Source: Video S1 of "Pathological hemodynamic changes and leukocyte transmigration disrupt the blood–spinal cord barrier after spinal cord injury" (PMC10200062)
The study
The authors give anaesthetised adult male mice a contusion injury by dropping a small weight on the exposed spinal cord at level T12, then image the living cord and examine fixed tissue to ask how the barrier between blood and cord changes in the early period. They also test cooling of the body and drugs.

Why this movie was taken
It is part of the in vivo observation of blood flow on the dorsal side of the cord, where the collecting veins lie. It shows dorsal ascending venules (dAVs), which connect with the dorsal spinal vein, in the epicenter (the directly impacted area), immediately after injury. Green is 150 kDa FITC-dextran injected into the bloodstream, which labels the plasma. It is a single-panel time-lapse fluorescence recording by CCD camera; the printed clock runs from 0 to about 24.8 s. Scale bar 500 µm. The mouse genotype and body temperature are not stated for this movie.

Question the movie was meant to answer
How does blood move in the dorsal ascending venules of the impacted area just after the injury?

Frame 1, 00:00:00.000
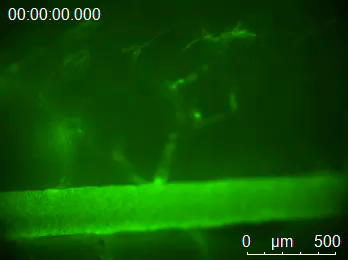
The dorsal spinal vein runs along the back of the cord and collects blood from smaller dorsal ascending venules, which drain the underlying tissue. Blood normally passes from capillaries through these venules into the vein, driven by a small pressure difference, so they are easily slowed by compression, clotting or clumped red cells. The 150 kDa FITC-dextran labels plasma and is normally kept inside vessels by the endothelial barrier; red cells exclude it and appear as dark gaps. The movie asks whether blood still moves through the venules just after a weight has struck this tissue.

At the start, the dorsal spinal vein, about 250 µm wide, is open and filled with labelled plasma, its fine grain probably produced by packed red cells. The venules joining it are much dimmer and discontinuous: two converge near one point on its wall, where plasma is concentrated in a bright spot, and further out only isolated segments are labelled. This patchiness could mean plasma separated from stalled columns of red cells, poor filling, or vessels dipping out of focus or under blood. The hazy patch beside another tributary may be leaked dextran or a deeper vessel. One frame cannot show flow, so stasis remains to be tested.

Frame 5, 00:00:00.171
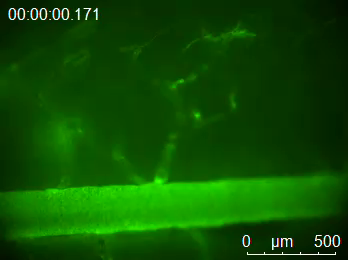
Blood in the larger impacted venule shows no clear progress toward the dorsal spinal vein over this first 0.17 s. In the two converging tributaries, the labelled plasma stretches and the gaps between them stay in register, as does the concentrated spot at the vein wall. The isolated segments further out also hold their places. In uninjured mouse cord even capillaries, the slowest vessels measured, averaged about 1 mm/s (PMC11014502), so a plasma gap travelling at such a speed would have moved well over 100 µm. The fixed pattern therefore favours stalled or very slow blood, probably plasma trapped between packed red cells. Smooth flow through unevenly visible vessels could look the same, and a creep of a few tens of µm/s could not show in so short an interval.

A darker pocket just upstream of the larger venule's mouth becomes clearer, perhaps clustered red cells, but detail sharpens throughout the image, so this is not evidence of movement. The vein may differ: the grain along its margin shifts away from the hazy-patch end and past the mouths of the converging tributaries, at very roughly 100-300 µm/s. Red cells drifting along the wall would do this, but five frames make it tentative.

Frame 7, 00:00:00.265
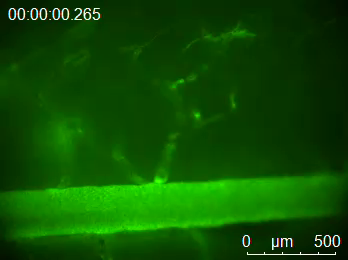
Blood in the larger impacted venule still makes no measurable progress toward the dorsal spinal vein. Its plasma stretches, gaps and concentrated spot at the vein wall keep their places, as do the isolated segments further out. Even at a slow 100 µm/s, a plasma gap would have moved about 25 µm since the start, roughly half the width of this tributary, so this strengthens the case for stalled or barely creeping blood. The neighbouring tributary also looks unchanged, but its contents are still too indistinct to exclude a slow creep. Evenly mixed flow behind a fixed pattern of visibility is still possible.

The pocket at the larger tributary's mouth now looks like a dark core rimmed by plasma. It stays in position, as a lodged red-cell clump would, though again part of the change is sharper detail.

The vein behaves differently: its walls stay still while the grain along its margin shifts from frame to frame, again mostly away from the hazy-patch end. Red cells moving along the wall would do this, which would mean the vein still flows while the larger tributary does not. Video compression also scrambles such fine texture, so this needs a longer interval.

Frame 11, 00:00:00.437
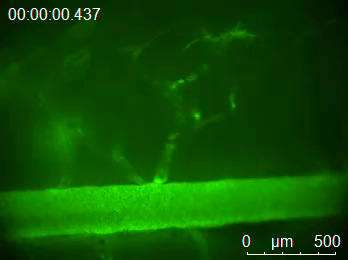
Blood in the larger impacted venule remains stalled or nearly so. Its plasma stretch, the dark-cored pocket at its mouth and the isolated segments further out all hold their places. A shift of about 10 µm since the start should show, so any plasma gap carried with the blood there is moving slower than roughly 25 µm/s. The dark break just upstream of its long plasma stretch is also stationary. A jammed column of red cells would do this, though so would a stretch of vessel hidden under tissue or blood, and the interval is still under half a second. The neighbouring tributary keeps its outline, but its red-cell pattern is not yet sharp enough for the same limit.

The dorsal spinal vein keeps its width, and its grain now covers stretches that looked smooth before. Video compression holds that grain still through much of this interval, so the earlier shift along the vein's margin cannot be followed here, and flow in the vein remains probable rather than shown.

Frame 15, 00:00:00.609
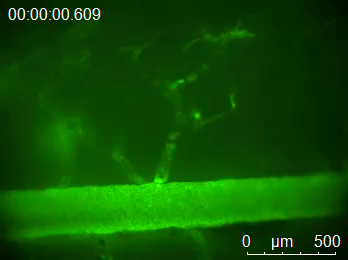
Plasma and red cells in the larger tributary still make no net progress toward the dorsal spinal vein. The rounded plasma spot at its mouth now resolves into a crescent against the vein wall, with thin plasma edges running up both sides of a darker, speckled core. Red cells packed in the middle with plasma along the wall would look like this. Detail is still filling in through video compression, so the new shape is probably a clearer view of a fixed structure, not blood shifting at the outlet.

The break upstream and the isolated segments stay put. With no shift of about 10 µm in 0.6 s, any plasma gap carried by the blood in the larger tributary moves slower than roughly 16 µm/s. Red cells sliding past a stationary-looking plasma edge remain possible, and the neighbouring tributary's contents are not yet resolved well enough for the same limit.

The vein, by contrast, is flowing. Followed over the whole 0.6 s, grain along its margin advances away from the hazy-patch end and past the mouths of both converging tributaries at roughly 200 µm/s. This is slow for a vein this wide, although blood near a wall always lags the centre of the stream, whose grain I cannot follow.

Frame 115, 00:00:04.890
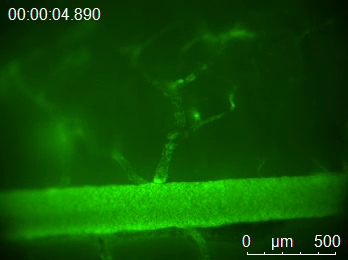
Drainage of the impacted tissue is now visibly uneven. Blood in the larger tributary stands as a column of clumped red cells with plasma trapped between them: dark clusters and plasma specks fill its length, including the reach upstream, and keep their arrangement once they are resolved. Not only the plasma cap at the mouth and the break upstream but the grain between them stays put, so net drift is below about 2-3 µm/s. Cells slipping through this column would have rearranged its grain, so it is essentially in stasis.

The neighbouring tributary is not. Faint plasma streaks and dark clusters creep along it toward the vein, at about 30 µm/s in its outer half and nearer 10 µm/s by the mouth. On the opposite side of the vein, a venule beyond the larger tributary sends plasma gaps into the vein at over 100 µm/s, most clearly near 3 s, while another, nearer the hazy-patch end, holds a motionless dark column.

The vein's marginal grain moves steadily past all these mouths at 200-260 µm/s. Plasma also passes down the stem beneath the hazy patch to the vein, at roughly 140 µm/s around 4-5 s, and a faint vessel now leads into the patch. The patch has not spread, so out-of-focus plasma in flowing vessels explains it better than active leakage.

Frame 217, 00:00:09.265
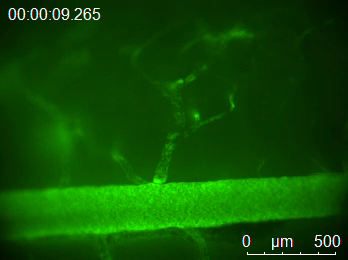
A stalled venule on the opposite side of the vein, toward the hazy-patch end, begins to move. Its dark red-cell column holds the same pattern until about 8.5 s; then plasma streaks start to slide along it toward the dorsal spinal vein and the dark column breaks up. A plug giving way, or a rise in upstream pressure past what packed red cells can resist, would restart flow like this; the movie reports neither pressure nor clot.

The larger tributary does not follow. Its plasma cap still sits at the vein wall, the dark break upstream has not moved, and the grain of its column is preserved, so net drift is below about 1 µm/s. The cap is probably plasma held where a stalled red-cell column meets the vein's lumen.

The neighbouring tributary keeps creeping toward the vein at roughly 20 µm/s, with plasma lines along its edges around a darker core of red cells. Plasma is accumulating at its far end, which brightens as a plasma-rich stretch arrives.

The vein stays wide, and its marginal grain still moves at 200-260 µm/s. The other opposite venule and the stem below the hazy patch also deliver plasma to it, and the patch has not clearly spread.

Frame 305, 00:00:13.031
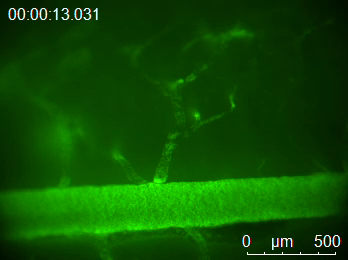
Blood now runs through the opposite-side venule that had been stalled. Plasma gaps travel along it into the dorsal spinal vein at roughly 100-140 µm/s until about 11 s, and then much more slowly, so its flow has restarted but is unsteady. Intermittent clearing of red-cell clumps could cause this, as could a varying driving pressure.

The larger tributary still holds a standing column. Its plasma cap, the dark core behind it, the break upstream and the fine grain of the column have kept their places, putting net drift below roughly 0.8 µm/s. Its specks flicker in time with refreshes of the video, so this is not jostling of cells.

The neighbouring tributary keeps its plasma-edged dark core, whose faint streaks creep toward the vein at about 30 µm/s in the outer half and 10 µm/s near the mouth.

Plasma becomes more distinct where the tributary beside the hazy patch meets the vein. Plasma packets pass down its stem at about 140 µm/s before the mouth brightens near 12.7 s, so this plasma comes from upstream and is draining; it is not seeping back from the vein. The patch has not clearly spread, so active dextran leakage is still unsupported. The vein's marginal grain continues past the mouths at 200-260 µm/s.

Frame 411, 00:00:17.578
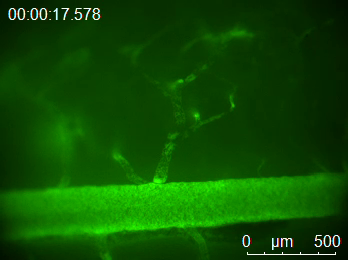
A plasma-rich stretch enters the opposite-side venule that restarted earlier. After a slow spell and a brief surge near 15 s, a sharp plasma front appears from about 16 s and advances toward the dorsal spinal vein at roughly 30 µm/s, pushing darker, red-cell-rich blood ahead of it. Plasma and red cells that separated while the column stood still would leave the vessel in such stretches.

Blood in the larger tributary remains in stasis. Its plasma cap, the break upstream and the grain of its column hold their places at 17.6 seconds, lowering the limit on net drift to about 0.6 µm/s.

The neighbouring tributary now carries coarser plasma streaks among dark clusters, and these travel: one leaves the far end near 13.5 s and slides toward the vein at about 25-30 µm/s. The change in texture is therefore new blood arriving, although red cells probably clump in it, as they do at very low shear in other work (PMC6053157).

Plasma at the mouth of the tributary beside the hazy patch stays distinct until about 17 s and is now fading, as expected once its packets have drained. The patch has not spread, leaving leakage unsupported. The vein's marginal grain still flows at 220-260 µm/s.

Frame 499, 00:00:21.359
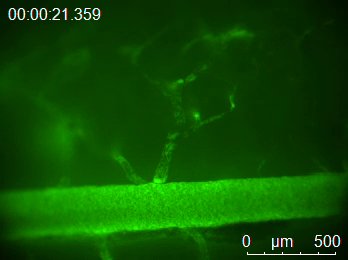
The plasma front in the opposite-side venule reaches the dorsal spinal vein at about 19 s, speeding up over its last stretch, and the vessel is left filled with plasma-rich blood. That venule has thus replaced its stalled, dark contents within this recording.

The larger tributary remains in stasis. Its plasma cap, the dark core behind it, the break upstream and the column's grain hold their places at 21.4 seconds, so net drift is below about 0.5 µm/s. In the limb above the break, however, a dark cluster has slipped some 15-20 µm toward the mouth since about 15 s while the blood below it stayed, so packed cells there may be settling by 2-3 µm/s. An obstruction, or a pressure difference too small to move packed red cells, would explain the standstill.

The neighbouring tributary still creeps toward the vein at about 15-25 µm/s. Its plasma-rich stretch moves on from the far end, which dims after 20 s as darker, red-cell-rich blood follows. Sharp features elsewhere have not blurred, so focus does not account for this.

The hazy patch has not spread, so dextran leakage remains unsupported. The vein's marginal grain passes at 220-260 µm/s.

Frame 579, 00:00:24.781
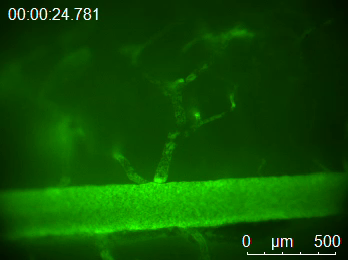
Blood in the larger tributary stays in stasis to the end of the recording. Its plasma cap, the break upstream, the fine grain of its column and the plasma-rimmed segments of its outer branches have kept their places for nearly 25 seconds, so net drift is below about 0.4 µm/s. A normally draining venule would have exchanged its contents many times over. Because the vein and several other venules keep flowing, a local cause is likely, such as clumped red cells, constriction or lost inflow to this branch, but the movie cannot say which.

The neighbouring tributary continues to drain slowly. The tail of its plasma-rich stretch moves from the far end down the vessel at about 25 µm/s, dark clusters follow it, and plasma collects in the widened part near the mouth. A fresh plasma patch appears at the far end in the last second or so. The opposite-side venule that restarted still passes an occasional plasma gap to the vein.

The hazy patch has not spread, so dextran leakage is unsupported over these seconds, though slower leakage is not excluded. The dorsal spinal vein remains open and filled, and the grain along its margin still flows at 200-260 µm/s.

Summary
Dorsal ascending venules collect blood from the cord and empty it into the dorsal spinal vein under a small pressure difference. The FITC-dextran marks plasma; red cells exclude it. Just after the impact these venules behave very differently from one another. The larger tributary holds a standing column of clumped red cells and trapped plasma: its cap at the vein wall, the break upstream and the grain between them keep their places to 24.8 s, apart from a slip of about 20 µm by one dark cluster above the break. The neighbouring tributary creeps toward the vein at about 15-30 µm/s, slower near its mouth, and carries a plasma-rich stretch followed after 20 s by darker, red-cell-rich blood.

A venule on the opposite side stands still until about 8.5 s, then restarts; a plasma front enters it near 16 s and reaches the vein at about 19 s. Another opposite venule and the stem below the hazy patch pass plasma into the vein at roughly 100-200 µm/s. The vein stays wide, and grain along its margin flows steadily at 200-260 µm/s. The hazy patch does not visibly spread.

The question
The movie answers it well for these vessels: blood in the impacted venules ranges from standstill through creep and stop-and-go to slow steady drainage. In the larger tributary the whole grain of the column is preserved for about 20 s, so stasis is a measurement there and not just a matter of fixed landmarks. All detectable movement is toward the vein; no reflux is seen. The speeds are low beside uninjured mouse cord, where even capillaries averaged about 1 mm/s (PMC11014502), but that was another method and the vein's faster central stream cannot be followed here. Without a recording of the same vessels before injury, the movie cannot show that impact caused the slowing. In the authors' recording of this field several minutes later, the larger tributary is evenly filled and its break is gone, which fits a reversible stasis.

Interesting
Adjacent venules sharing one outlet region behave differently while the vein flows past both. Raised vein pressure alone would not do this, so local obstruction or unequal upstream supply is likely. Fairly high confidence in the difference, less in the cause; labelled red cells and line scans along both vessels, before and after impact, would test it.

The larger tributary keeps a plasma cap where it meets the flowing vein. A lodged red-cell column could end there, with vein plasma washing its face, or a clot or constricted mouth could hold it. The cap is clear but its cause is a guess; platelet, fibrin and red-cell labels with optical sectioning would separate these.

The opposite venule recovers within the recording: its dark column breaks up after 8.5 s, flow comes in bursts, and plasma-rich blood replaces it. The moving streaks and front show outflow, not a focus change. Whether a plug yielded or pressure rose is unknown. It suggests that some early stasis is a reversible jam of red cells; following pressure, vessel diameter and platelets during such a restart would test this.

